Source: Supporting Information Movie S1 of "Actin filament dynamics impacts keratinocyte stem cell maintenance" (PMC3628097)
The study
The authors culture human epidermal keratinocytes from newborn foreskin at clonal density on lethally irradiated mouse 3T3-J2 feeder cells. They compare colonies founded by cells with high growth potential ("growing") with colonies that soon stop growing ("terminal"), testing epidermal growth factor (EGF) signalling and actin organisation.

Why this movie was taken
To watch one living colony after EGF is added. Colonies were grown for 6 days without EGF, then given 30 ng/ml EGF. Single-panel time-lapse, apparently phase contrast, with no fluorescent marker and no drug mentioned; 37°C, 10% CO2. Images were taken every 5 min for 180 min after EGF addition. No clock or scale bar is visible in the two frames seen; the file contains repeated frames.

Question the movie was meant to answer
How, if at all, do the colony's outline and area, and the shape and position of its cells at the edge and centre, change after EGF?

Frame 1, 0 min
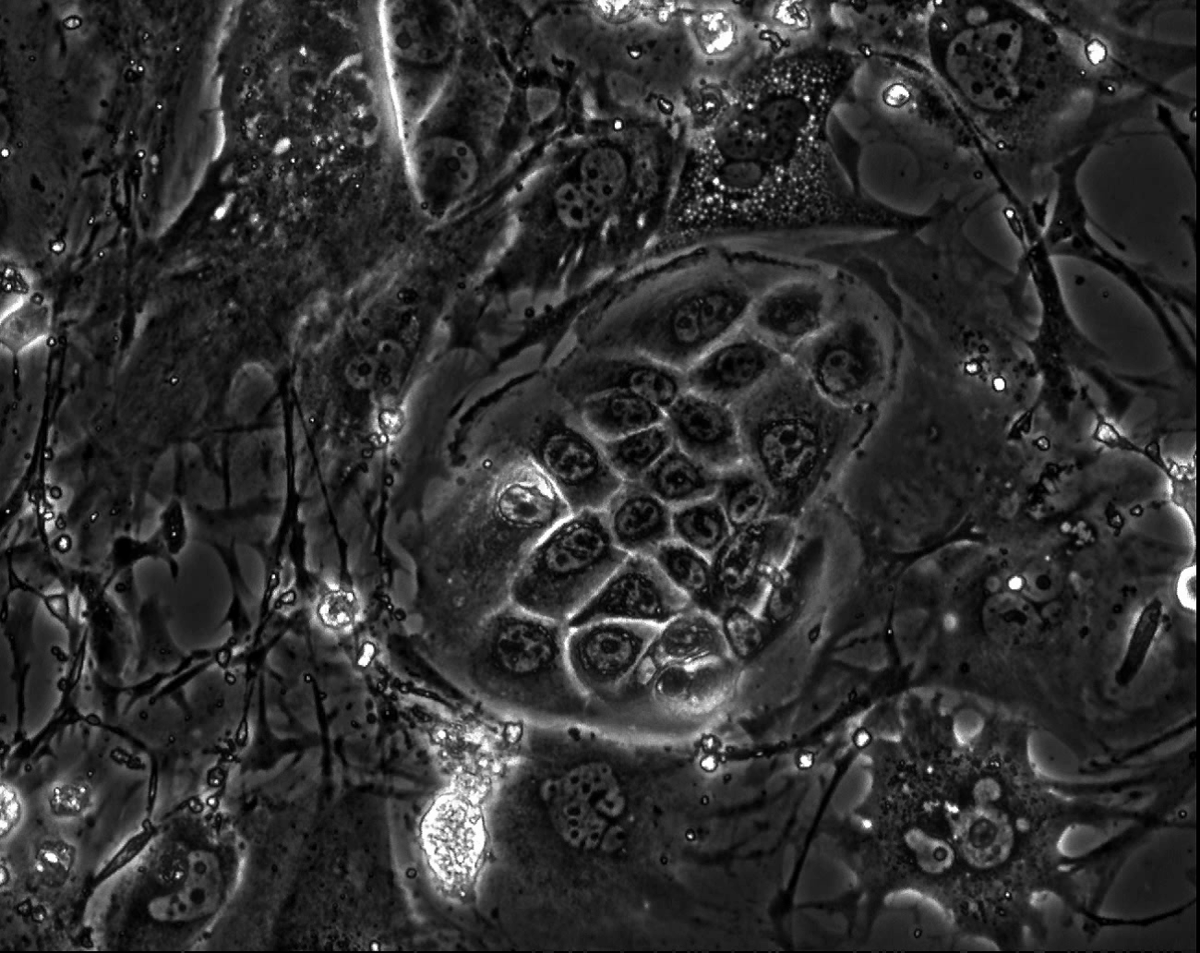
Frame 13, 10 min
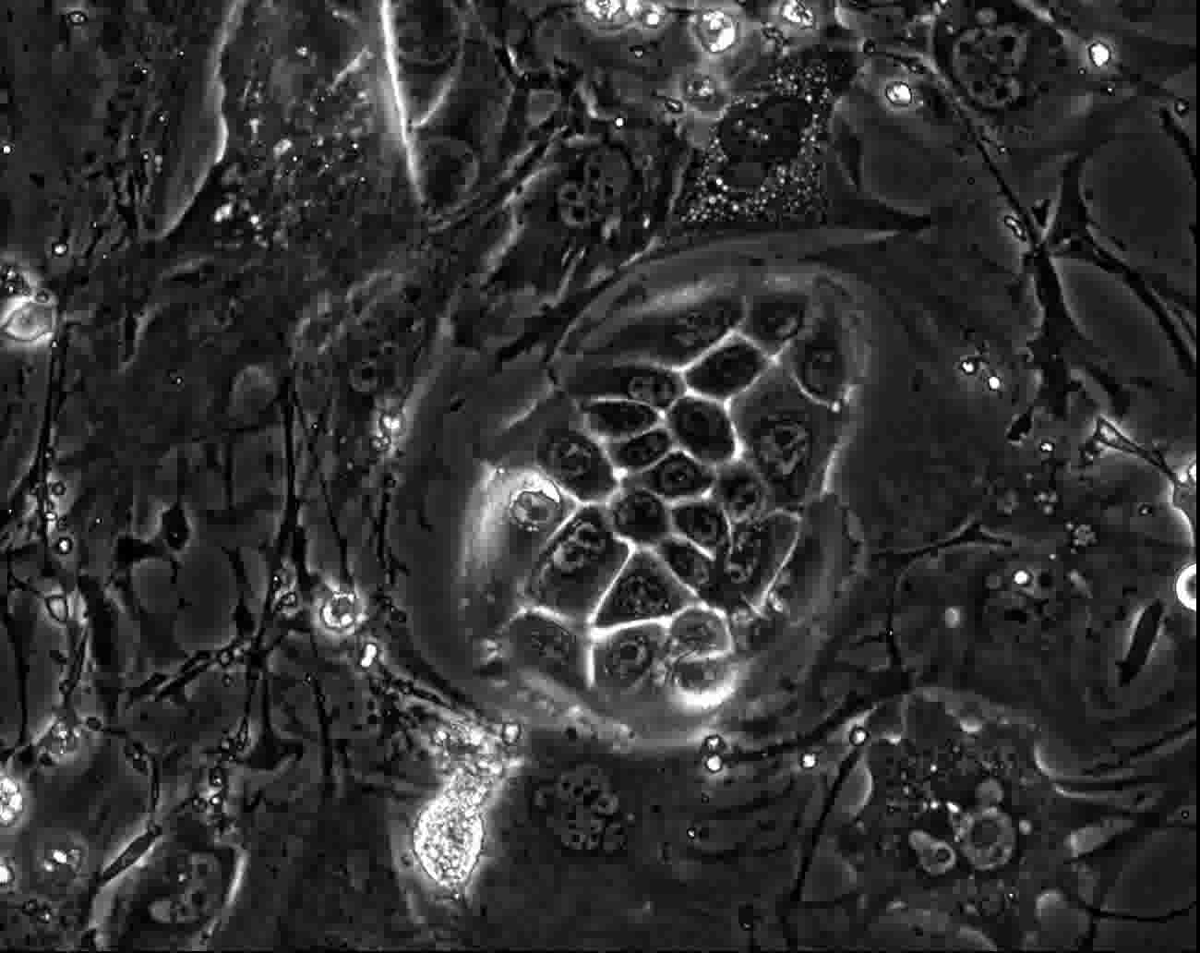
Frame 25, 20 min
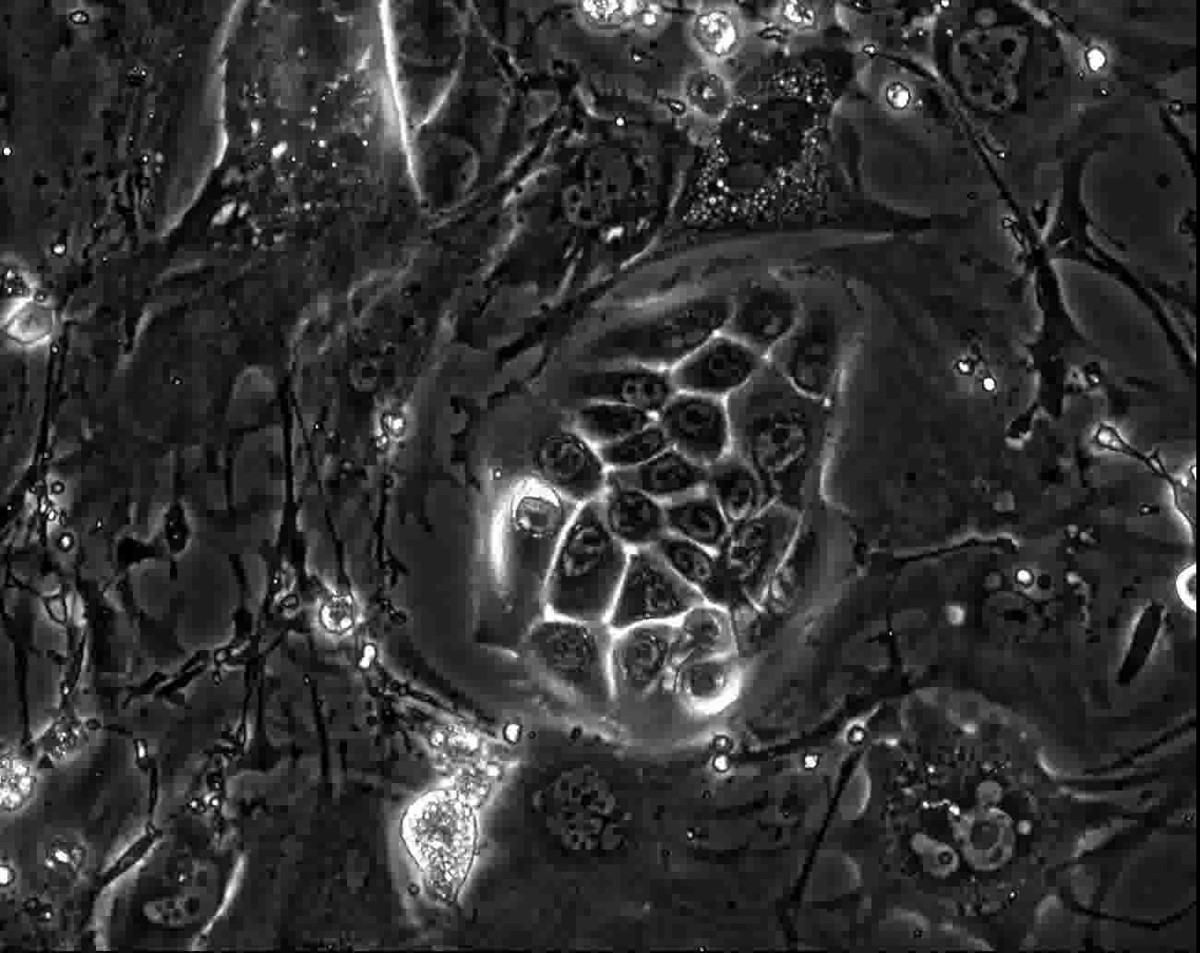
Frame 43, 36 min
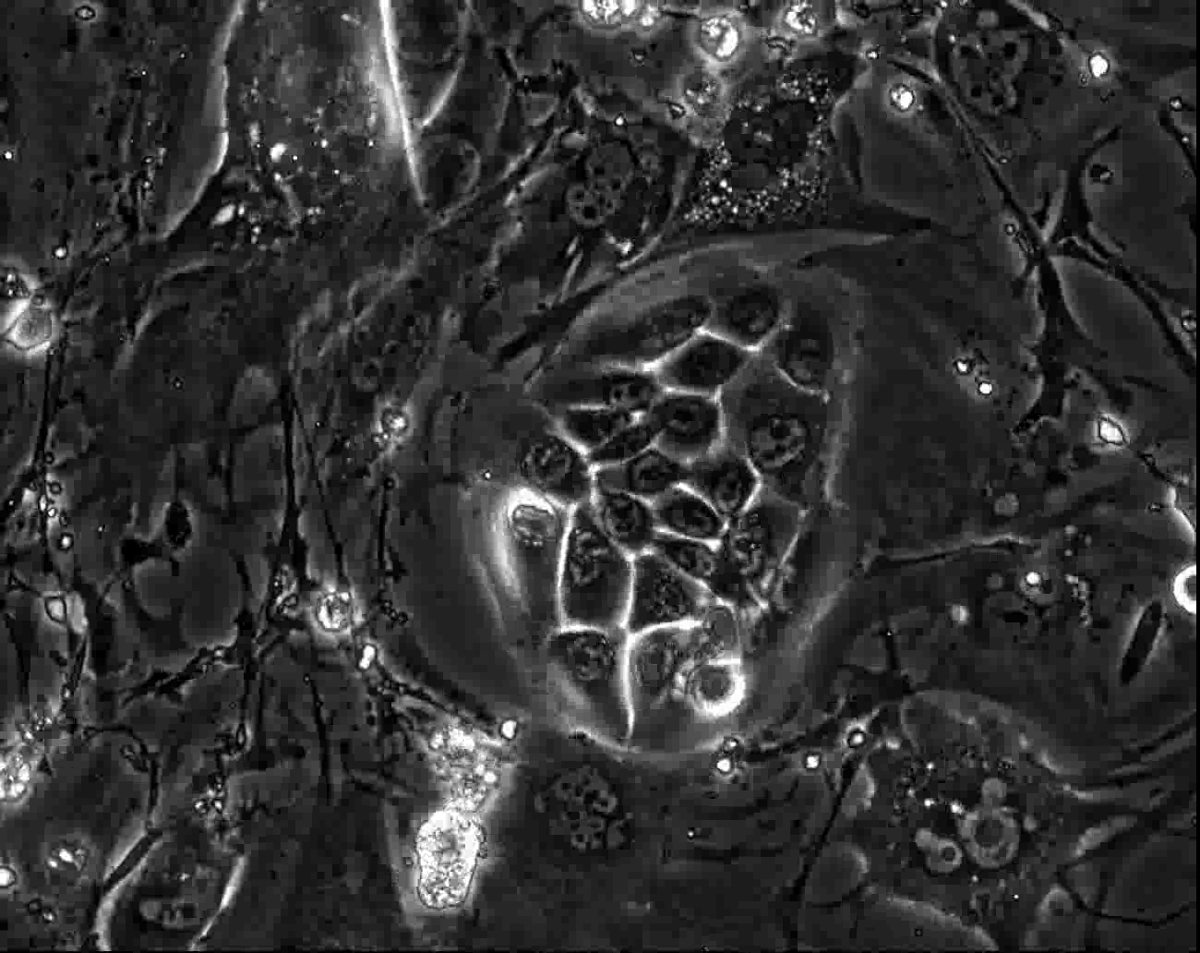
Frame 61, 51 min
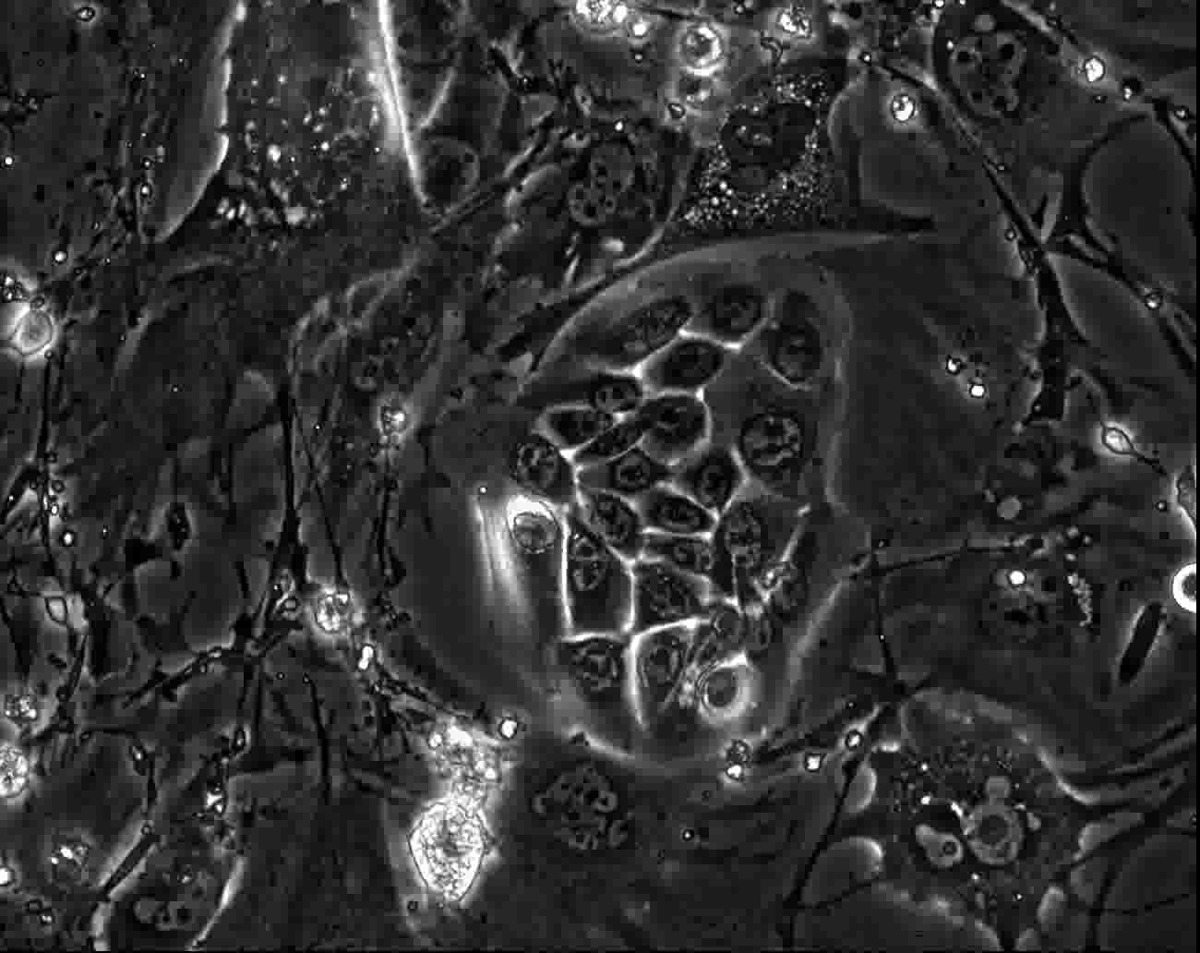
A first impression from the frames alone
One colony contracts fast, then slowly re-spreads beyond its starting cell area. Seen: the cell group draws in within 10-15 min (about 9-10% by the earlier notes), regains its area by about 80 min and ends above it. The study sorts colonies into those that expand and those that shrink after EGF; this one does both in order. Inference: the two classes may be phases or proportions of one response, with a fast myosin-type pull followed by slow protrusion, so classification would depend on when area is scored. One colony, no pre-EGF footage and an indistinct left rim limit this.

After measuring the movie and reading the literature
Terminal skin-cell colony shrinks, then re-spreads, after EGF
After the growth factor EGF is added, this one small colony of large skin cells pulls in by about a tenth within a quarter of an hour and spreads back over the next hour or more, as the source paper already reports for its "terminal" colonies; the movie is almost certainly the terminal one, not the growing one.

What cannot be tested comes first. There is no footage before EGF, no vehicle or drug movie, and only one colony of this kind, so the cause of the movement in this colony is untested here.

The early movement is real. By 16 min, 17 of 23 tracked nuclei are closer to the centre of the group and 2 are farther; 30 of 33 triangles drawn between neighbouring nuclei have shrunk. The hull around the nuclei falls to 0.90 of its starting area, returns to 1.00 at about 81 min and ends near 1.12. Points on the surrounding feeder cells stay within half a percent over the period of the dip, and drift by up to 2.4% in one measure by the end.

The overshoot is weaker. At the end 14 nuclei lie farther out and 8 closer, and 15 of 33 triangles are still smaller than at the start. A hand-traced outline gives 0.84 at the dip and 1.06 at the end, with an error of about 0.06. Return to the starting size is likely; a gain in attached area is not shown, and rearrangement may account for part of it.

The first reader took this for the growing colony and inferred that one colony spans both classes. The other movie speaks against that. It is a compact sheet of small cells in which 78 of 94 tracked points have moved outwards by 16 min and 6 inwards, although not every part of it expands and its tracked area slips a little late on. That is the growing colony of Movie S1. The present colony, with about two dozen large flat cells, must be Movie S2.

Read so, the sequence is the paper's own result. The text says terminal colonies rapidly shrink before expanding again. Figure 1B plots a fall to about 0.88 and a partial rise, with no fall without EGF. Figure 2C shows a terminal-colony cell whose edge retracts by 30 min and is spread again at 60 min. Figures S2B and S5A repeat the dip. The idea of a balance between pull and protrusion is also tested there: with Rac1 or PI3K blocked, growing colonies dip first and then recover, and by the text ROCK or myosin inhibition removes terminal shrinkage. But untreated growing colonies do not dip, so the two classes are not shown to be phases of one response.

One detail differs: the terminal means stay below their starting size at 180 min, whereas this colony recovers. With one colony, a different measure and a blurred left rim, that is best taken as ordinary variation. The molecular mechanism is inferred from the paper and not seen in this movie.

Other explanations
1. A growing colony that both contracts and expands, so that the classes are phases of one response: about 3%. For: compact outline, net gain in nuclear hull. Against: the other file is plainly the growing colony and 78 of 94 points there move outwards by 16 min, 6 inwards; cell size and number here fit terminal. 
2. An intermediate or mixed colony, explaining recovery beyond the published terminal mean: about 15%, as a refinement of the best explanation. For: hull about +12%; Fig 5C shows a terminal colony of similar build with some small cells. Against: one colony, a measure different from the paper's, fate unknown. 
3. Disturbance by medium addition or temperature at time 0: about 5%. For: no pre-EGF footage, so untested in this movie. Against: feeder points steady; vehicle-treated terminal colonies do not dip in Fig 1B or S2B. 
4. Drift, focus or compression artefact: under 2%. Compression differs between frame 1 and later ones, but 44 background points do not contract early. 
5. Late gain is rearrangement rather than more attached area: about 50% as a contributor, raised after the count. 15 of 33 triangles are still smaller at the end; the right edge moves in from x about 895 to 825 while the lower edge moves out.

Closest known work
Nearest: PMC3628097 (opened; source). Same: EGF, terminal colony, dip of about a tenth and re-expansion on the same time scale. Differs: its terminal means stay below start at 180 min. What is left: possible full recovery in one colony. PMC6904747 (opened, passages only): same method of culture and imaging; recalls that Y-27632 and blebbistatin attenuate EGF-induced colony dynamics; colonies there are kept in EGF, so no acute dip is measured. Not opened, seen only in search listings and used as leads: PMC10392064 and PMC8128884 (oral keratinocyte motion and EGF), PMC8942371 (Rho and Rac1 in single-cell protrusion cycles).

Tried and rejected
Drift or zoom as the cause: rejected by 44 background points. A tracker that always gives a dip: rejected by the growing colony. One-nucleus leverage: leave-one-out keeps the dip at 0.88-0.92. Overshoot as a group-wide expansion: rejected by the count, 15 of 33 triangles still smaller at the end. My earlier wording that the growing colony expands monotonically and has well over a hundred cells is withdrawn: late tracked area falls slightly, and I did not count its cells. Automated outline segmentation was not attempted because feeder texture and the pale left crescent blur the rim; hand tracing was used with its error stated. The affine fit in the main movie between 131 and 172 min is unstable (1.06, 1.02, 1.05) because corner nuclei lose track. Four literature searches found nothing closer than the source paper.

